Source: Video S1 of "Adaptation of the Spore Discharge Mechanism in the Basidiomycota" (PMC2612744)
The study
The authors use ultra-high-speed video microscopy and mathematical modelling to compare ballistospore discharge in seven basidiomycete fungi, from yeasts, rusts and smuts to mushroom-forming species. In such fungi a fluid droplet, called Buller's drop, forms by condensation at the base of the spore shortly before discharge.

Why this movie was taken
It is the example from a gilled mushroom, Armillaria tabescens. Fruiting bodies were collected fresh in Oxford, Ohio; slices under 1 mm thick were placed on distilled water agar and filmed on an inverted compound microscope with long-working-distance objectives. Single greyscale view; no stain, fluorescent marker or experimental treatment is described. Recorded at 50,000 frames per second, so 20 µs per frame if the 107 frames are consecutive, which is not stated. No clock, scale bar or labels are seen in the first and last frames. The dark material at the right is unlabelled.

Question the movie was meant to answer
What happens to a spore and any fluid on it around the time of discharge, and how does the spore move?

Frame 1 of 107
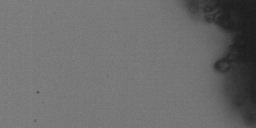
The dark, lumpy mass is most likely the edge of a gill slice from *Armillaria tabescens*, with its fertile layer, the hymenium, facing open air. In gilled mushrooms, this layer bears basidia, each typically carrying four spores on tapering stalks called sterigmata. Work on other ballistospores shows that mannitol and other sugars on the spore surface draw water from humid air. Buller's drop grows at the hilar appendix, near the sterigma, while a second volume of water collects on the adjacent spore face. When the two touch, they coalesce, surface tension shifts the drop's mass onto the spore, and the resulting momentum breaks the spore from its stalk (PMC4624964). The launch is therefore powered by surface tension rather than by a bursting cell. The gill needs only a short throw, enough to clear its surface without hitting the opposite gill, after which the spore can fall.

For now the system is at rest. One mature spore, a dark-rimmed oval with a paler centre, projects from the hymenium with its long axis oblique to the gill. A smaller round knob, about half as wide as the spore and also dark-rimmed with a pale centre, sits between the spore's base and the tissue. That is where Buller's drop belongs, and a water droplet would refract light in this way, so the spore is probably primed for launch. The hilar appendix or sterigma tip could contribute to the knob, because the tissue behind it hides its far edge. No spore is in flight.

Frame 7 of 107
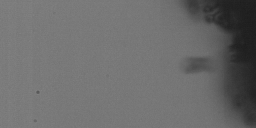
The spore has been discharged, and the knob at its base has gone with it. Both stay still through frame 5. In frame 6 the knob and the spore's gill side fade together by about a quarter while a faint crescent appears ahead of the spore, so release falls within that exposure. By frame 7 the spore is in open air and nothing remains where the knob was, so separation and acceleration fit within about two frames, or 40 µs if the frames are consecutive.

The spore heads almost straight out from the gill, smeared by its own speed, its centre about 1.2 spore lengths from where it sat. Taking a spore length of 8–10 µm (8.5 µm in the related *A. solidipes*, PMC5267591), that is at least 0.5–0.6 m/s, a loose estimate without a scale bar. The smear has no mirror symmetry along the path, as expected if the spore is already spinning.

The knob's loss at the moment of launch, with no droplet left on the hymenium or seen separately in the air, is what merger of Buller's drop with the spore would produce. The merger itself is too fast to see. The surrounding hymenium does not measurably move.

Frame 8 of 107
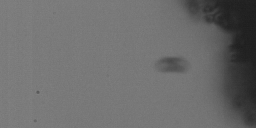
The discharged spore is now coasting: it has left the gill, nothing is pushing it, and it carries only the momentum gained at launch. Between these frames its centre advances about one and a half spore breadths, or 1.2 lengths, along an almost straight line away from the hymenium. With the same assumed length of 8–10 µm, that is about 0.5–0.6 m/s if the frames are consecutive, in line with the earlier estimate. The smear is nearly as long as the step, so the exposure fills most of the interval between frames and no frame seems to be missing.

Air drag must already be slowing the spore. For a body this small, drag should remove most of its speed within one or two tenths of a millisecond, though a single interval cannot show that. Gravity is negligible over this time.

The spore is also spinning. The darker leading part of the smear shifts from one side to the other, and an elongated body carried at this speed reproduces the two smears best if it turns by more than a quarter turn between them, probably nearer 140°. Spin is expected when the launching force acts at the spore's base, off its centre of mass. No separate droplet trails the spore or remains at the gill, which fits fluid riding on it.

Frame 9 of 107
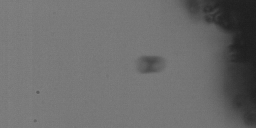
The spore is still coasting on its launch momentum, and drag is beginning to show. Its centre advances about 1.3 spore breadths, compared with 1.5 over the previous interval, and its motion smear is shorter. On the assumed spore length, that is about 0.42–0.53 m/s if the frames are consecutive. One such drop is close to the limit of judging a blurred outline.

The spore is still spinning in the plane of view, by roughly 70° since the last frame. This explains why its profile across the path is broader and why the darker leading side has switched again: its long axis has swung across the path. The hourglass shading comes from the dark rim overlapping itself during the exposure; a single turned, smeared body reproduces it, so no constriction or attached drop is needed.

The path stays nearly straight, and no droplet separates from the spore. Any fluid from the launch must be lying on the spore, though blur hides where.

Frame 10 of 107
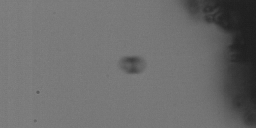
Air drag is now visibly braking the spore. Its centre advances about 1.1 spore breadths, after 1.5 and then 1.3 in the two previous intervals, and its motion smear shortens again. Two successive decreases make real deceleration more convincing than in frame 9. On the assumed spore length, the speed is about 0.35–0.45 m/s if the frames are consecutive.

A loss of about 15% per frame fits viscous drag on a body this small: the force scales with speed, so speed should decay roughly exponentially over 100–200 µs. Such braking would probably limit the throw to less than a tenth of a millimetre, suitable for a gap between gills.

The spore turns by about another 60°, and its long axis now lies steeply across the path. That keeps its profile broad and centres the hourglass shading. Spinning and forward motion therefore go on together, with drag opposing both. The path remains straight, and I see no fluid separating.

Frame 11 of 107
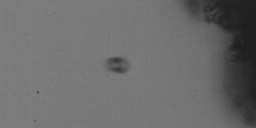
Air drag continues to slow the spore as it spends its launch momentum. The spore advances a little under nine-tenths of its breadth, compared with about 1.1 before, and its smear shortens again, a third successive decrease. On the assumed spore length, that is about 0.3–0.36 m/s. If speed keeps falling by about 15% per frame, the spore should coast only about five more breadths before its launch momentum is nearly spent.

The spin is slowing even faster. The spore turns by only about 30°, half the angle of the previous interval, and always in the same sense. Theory predicts this: for a small sphere in air, viscous drag stops rotation about three times faster than it stops forward motion.

The hourglass bar has given way to a paler centre between two offset dark sides, which is what slower travel and the changing tilt do to the overlap of the rim. This is further evidence against a constriction or attached drop. The path remains straight and no fluid separates, but merged fluid on the spore still cannot be distinguished.

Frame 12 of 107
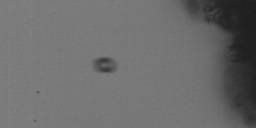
Air has now taken about half the spore's early flight speed and, since kinetic energy goes with speed squared, roughly three-quarters of its energy of motion. It advances about three-quarters of its breadth, against a little under nine-tenths before, or about 0.24–0.3 m/s on the assumed spore length.

Halving over four frames (80 µs if consecutive) implies a decay time near 115 µs. That is about what viscous drag would do to a water-dense sphere 6–7 µm across, a plausible breadth for a spore 8–10 µm long, so the braking and the assumed size agree.

The spore turns by roughly another 15–20°, less than in the previous interval, so its spin is fading well ahead of its forward speed. The pale centre is now better enclosed by the dark rim, as expected with less motion blur. A faint speck beside the spore stays put as the spore passes, so it is not shed fluid. Buller's fluid on the spore remains unresolved.

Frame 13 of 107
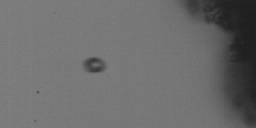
The spore is still coasting and losing momentum to air drag, with no sign of a second push. Its centre advances a little under two-thirds of its breadth, less than in the previous interval, or roughly 0.2–0.26 m/s on the assumed spore length. This fits the same exponential decay, which leaves three or four more breadths of coasting. It turns by only about 10°, so the launch spin is nearly gone while much of the forward motion remains.

Slower travel during the exposure now lets the dark rim show as a nearly closed oval around a pale centre. That further supports a single intact body and argues against a constriction. The leading rim is darker than the trailing one, which could reflect the spore's tilt, residual blur or uneven wetting. The shape alone cannot show whether merged Buller's fluid coats the spore, but no droplet bulges from it or breaks away.

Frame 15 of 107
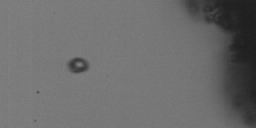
The spore is still coasting to a stop in air, with viscous drag taking about the same fraction of its speed each frame. It advances a little over half its breadth, then about 0.45, or roughly 0.14–0.18 m/s by the end on the assumed spore length. At that rate, two to three more breadths of coasting remain. Its path stays nearly straight.

With less blur, the rim now closes around the pale centre and reveals a slight slant that changes by about 10° over the two frames, the last of the launch spin. The body is longer along its path than across it, and little of that extra length can be smear, because it now moves less than half a breadth per exposure. A faint point on its leading edge could be the hilar appendix, though it is near the resolution limit. No fluid breaks away.

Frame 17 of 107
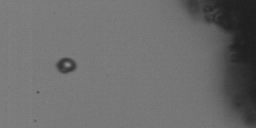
The spore has nearly spent its launch momentum, and air drag is still the only force visibly shaping its flight. It advances about 0.4 of its breadth and then about 0.35, or some 0.12 m/s if that breadth is 6–7 µm. Speed is less than a quarter of its early value, so roughly 95% of its energy of motion has gone. It has flown about nine breadths and should coast only about two more, a throw somewhat under a tenth of a millimetre.

The leading point and the off-centre pale spot nearly hold their positions; the spore turns by only a few degrees over these 40 µs. Their persistence makes that point more likely a real feature, either the hilar appendix or a tapered spore end. One leading side looks fuller and darker, perhaps from merged Buller's fluid or simply the spore's shape. No fluid separates.

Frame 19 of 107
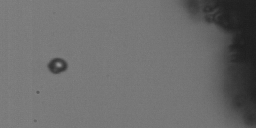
The spore is still gliding to a halt against viscous drag. It advances about 0.3 and then about 0.25 of its breadth, leaving less than a fifth of its early speed and roughly 3% of its energy of motion, or about 0.09 m/s if the breadth is 6–7 µm. About one and a half breadths of coasting should remain. The path is still nearly straight.

The outline barely shortens as the spore slows, staying roughly 1.25 times longer along its path than across, so the spore is truly elongated and lies nearly along its path. That is stouter than dry spores of the related *A. solidipes*, about 8.5 by 5.2 µm (PMC5267591). Fluid spread along one side could fill out the profile in this way, but species and viewing angle could also explain it.

The bulge on one leading side and the leading point persist without visible sloshing or tumbling. A shallow flattening behind the bulge could mark spore shape or the edge of settled fluid.

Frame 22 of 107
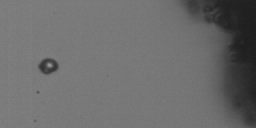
The spore is drifting through the last of its launch momentum, with air drag still removing roughly a tenth or more of its speed each frame. It advances about 0.2, 0.18 and then 0.16 of its breadth, reaching roughly 0.06 m/s if that breadth is 6–7 µm. Little more than a tenth of its early speed and under 2% of its energy of motion remain, enough for about one more breadth of coasting.

The leading point, bulge and pale spot keep their arrangement, turning by no more than a few degrees, so the launch spin has died away. It faded about three times faster than the forward speed, as viscous drag predicts for a small, roughly spherical body.

The notch behind the bulge persists and looks a little clearer. The lack of sloshing does not argue against fluid: surface tension should settle so small a volume within microseconds, so the bulge could be merged Buller's fluid at rest or simply spore shape.

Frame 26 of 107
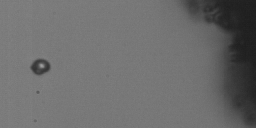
Air drag has nearly stopped the spore. Its steps shrink from about 0.14 to 0.1 of its breadth, roughly half a breadth over the interval, leaving about 0.03 m/s if the breadth is 6–7 µm. Around 6% of its early speed and under half a percent of its energy of motion remain, enough to coast perhaps half a breadth further.

The leading point, bulge, notch and pale spot keep their arrangement, so the spore neither tumbles nor visibly changes shape. That stability fits a settled fluid coat or a fixed spore contour equally well.

The path now drifts sideways by a few hundredths of a breadth, close to the measurement limit. A weak air current, a slightly oblique launch or, if the microscope was tilted, the start of settling could produce this. On a conventionally mounted inverted microscope, gravity acts along the line of sight, so sinking would alter focus, and none is evident.

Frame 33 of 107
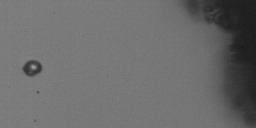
The spore is at the end of its launch-driven flight, with viscous drag leaving little more than a slow drift. It moves another half breadth away from the gill in steps that shrink to about 0.05–0.06 of its breadth, or roughly 0.02 m/s. That is about 4% of its early speed and under 0.2% of its energy of motion. The last steps look slightly longer than a 15% loss per frame predicts, perhaps because moving air is starting to carry the spore, though the difference is near the measurement limit.

The sideways drift is now clearer, about 0.08 of a breadth in the same direction throughout. That is nearly 4 mm/s on the 6–7 µm assumption, faster than the 1–2 mm/s expected for settling. This weakens the settling explanation in frame 26 and favours a weak air current or a curved launch path.

The point, bulge, notch and focus stay the same, so there is no visible tumbling or fluid loss.

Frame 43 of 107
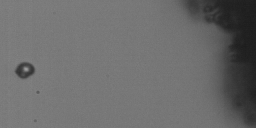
The spore has spent nearly all its launch momentum and is now carried by slow-moving air. It moves almost another half breadth from the gill in steps that settle from about 0.05 to 0.04 of its breadth, or roughly 0.015 m/s. At a 15% loss per frame it should have coasted little more than half as far and slowed about fivefold. Something is sustaining the motion, and an air current, perhaps convection from the illumination, is the likeliest candidate. The tissue stays still, so specimen drift is not the cause.

The sideways component is steady, at about 4 mm/s. A sustained oblique velocity supports a current over the curved launch path suggested in frame 33. The launch itself probably threw the spore about 0.07 mm, though that distance scales with the assumed breadth.

The spore's pose changes by no more than about 2°, so no tumbling resumes. No fluid separates, and the outline does not visibly shrink.

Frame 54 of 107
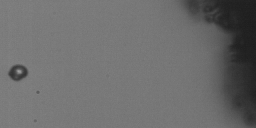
The spore is now moving essentially with the air around it, its launch momentum spent. It moves another 0.4 of its breadth from the gill in nearly even steps of about 0.04, or roughly 0.013 m/s on the 6–7 µm assumption. Leftover momentum should have fallen about sixfold over this interval, so the even pace strengthens frame 43's case for a current. Outward motion is slightly slower than before, while sideways drift holds at about 4 mm/s, perhaps because the local flow varies. Basidiospores carry electric charge and can be pulled by charged plastic (PMC5267591), so a weak electrostatic pull remains possible.

The leading point, bulge and pale spot hold their orientation to within about a degree. A faint paler patch within the bulge suggests it refracts light separately from the main body, as a fluid cap or a curved spore wall would. No fluid separates, and the bulge does not visibly shrink.

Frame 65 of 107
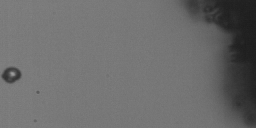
The spore is still being carried by the surrounding air, with nothing left of the launch that I can detect. It moves another 0.4 of its breadth from the gill in steps of just under 0.04, or about 0.012 m/s on the 6–7 µm assumption, and drifts sideways at about 4 mm/s. Leftover launch speed should have fallen sixfold, so this steady oblique motion again favours a current, though a weak electrostatic pull is not excluded.

The leading point, bulge, notch and pale spot keep their orientation within measurement limits. The bulge persists without shrinking, but that says little about whether it is fluid. A droplet a few micrometres across would last only a few milliseconds in dry air but much longer in nearly saturated air, such as probably lies close to wet agar and gill tissue, and the spore has flown for only about 1.2 ms. Other work indicates that the fluid travels with the spore and evaporates once it is airborne (PMC4624964). No fluid separates.

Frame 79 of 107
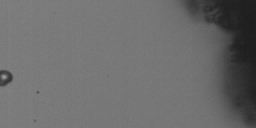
The spore is still riding the surrounding air, and that drift now takes its leading end out of view. It moves about half a breadth farther from the gill in even steps of just under 0.04, again about 0.012 m/s on the 6–7 µm assumption, with sideways drift still near 4 mm/s. Roughly 1.5 ms after launch, more than ten drag decay times have passed, so essentially none of this motion can be launch momentum.

This handover matters biologically: the launch clears the hymenium, then airflow and settling determine where the spore goes. In intact mushrooms, evaporative cooling can drive currents that carry spores; here the current's source is unknown and may belong to the lit slice-and-agar setup.

The bulge, trailing notch and pale spot keep their arrangement while visible, so I see no tumbling or fluid loss. The leading point can no longer be followed, and the bulge's identity remains unresolved.

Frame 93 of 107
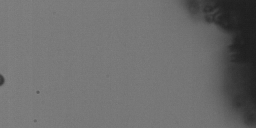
The spore is still drifting with the air, now about 1.7 ms after launch if the frames are consecutive. It moves another half breadth from the gill in even steps of just under 0.04, about 0.012 m/s on the 6–7 µm assumption, with sideways drift still near 4 mm/s. This pace has barely changed since frame 54, as expected once drag has locked a small body to a steady flow. The fixed specks are probably on glass or optics, so the spore is my only tracer and a weak electrostatic pull cannot be excluded.

The bulge and pale spot leave view in turn, and only the rounded trailing end remains. That end keeps its curve and sheds no fluid, but it can no longer test whether the bulge was merged Buller's fluid. The hymenium stays still, with no recognisable second discharge.

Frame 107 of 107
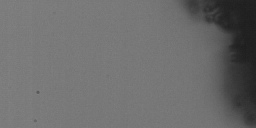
The air has now carried the spore completely out of view. Its last trailing edge keeps the same slow, even pace until about frame 100 and is gone by frame 102, roughly 1.9 ms after launch if the frames are consecutive. It leaves no droplet or fragment along its path, and nothing follows from the gill.

The movie therefore shows phases of very different length: a launch completed within about 40 µs; a spin that dies within roughly 150 µs; forward flight that drag nearly stops within half a millisecond; and then passive drift. The knob at the spore's base, probably Buller's drop, vanished at launch with no residue, which fits surface-tension catapulting with the fluid carried along. The merger itself was too fast to see, and whether the bulge in flight was that fluid remains unsettled.

The hymenium stays still, with no second discharge. One launch evidently did not jolt any neighbouring spore free within 2 ms, as expected if each spore waits for its own drop to mature, though I cannot tell whether any neighbour was primed.

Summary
*Armillaria tabescens* basidia carry spores on the gill surface, the hymenium. In work on other ballistospores, Buller's drop merges with water on the adjacent spore face, and the released surface energy launches the spore (PMC4624964). Here a projecting spore, with a small round knob at its base that is probably Buller's drop, sits still through frame 5 (80 µs at 20 µs per frame if consecutive). Both are gone from the gill by frame 7, so launch takes about 40 µs or less. On an assumed breadth of 6–7 µm the spore leaves at roughly 0.5 m/s, straight out from the gill and spinning. Viscous drag halves its speed between frames 8 and 12 (80 µs), stops the spin about three times faster, and takes nearly all its momentum by frame 33, about 0.5 ms after launch, ending a throw of about 0.07 mm. The spore then drifts at a nearly steady 0.012–0.015 m/s, probably carried by moving air, until it leaves view by frame 102 (about 1.9 ms after launch). The hymenium does not measurably move, and no second discharge is seen.

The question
The movie answers much of this. The motion is clear: abrupt release (frames 5–7), a nearly straight flight braked roughly exponentially by drag (frames 8–33), a launch spin that fades by about frame 15, then slow oblique drift (frames 43–101). Absolute speeds and distances remain estimates without a scale bar.

The fate of the fluid is shown only in part. In frames 1–5 a dark-rimmed, pale-centred knob about half a spore breadth wide lies at the spore's base, and it disappears in the same exposure as the launch. In the study's rust movie, a plainly visible drop at the spore's base likewise vanishes as the spore leaves. No droplet stays at the gill or breaks away in flight, so the fluid probably travels with the spore. The merger is too fast to see, and the knob could partly be hilar appendix. A bulge on one leading side (frames 17–79) could be the merged fluid or simply spore shape.

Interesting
1. The spore spins as it leaves. Matching its later outline to the smeared frames gives turns of about 70°, 60°, 30° and 20° between successive frames from 8 to 12, and probably about 1.4 turns in all since launch. The spin decays in about 35 µs against about 110 µs for speed, close to the 3.3-fold ratio expected for a sphere in viscous air. An off-centre push, as from a drop moving at the spore's base, would cause it. I am confident of the spin after frame 9, less of the total. Shorter exposures would test it.

2. The spore's slow drift stops decaying after about frame 43, with a steady sideways part near 4 mm/s. Air flow, perhaps convection from the lamp, could take over dispersal once the throw ends. I am fairly confident the motion is sustained, less so of its cause. Adding tracer smoke, changing the illumination, and applying an electric field would separate flow from spore charge.

3. The notch behind the bulge could mark the edge of a fluid cap that has not spread over the whole spore. Confidence is low. Comparing launched spores with dry ones at matching orientations, or filming longer in dry air to see the bulge shrink, would decide.

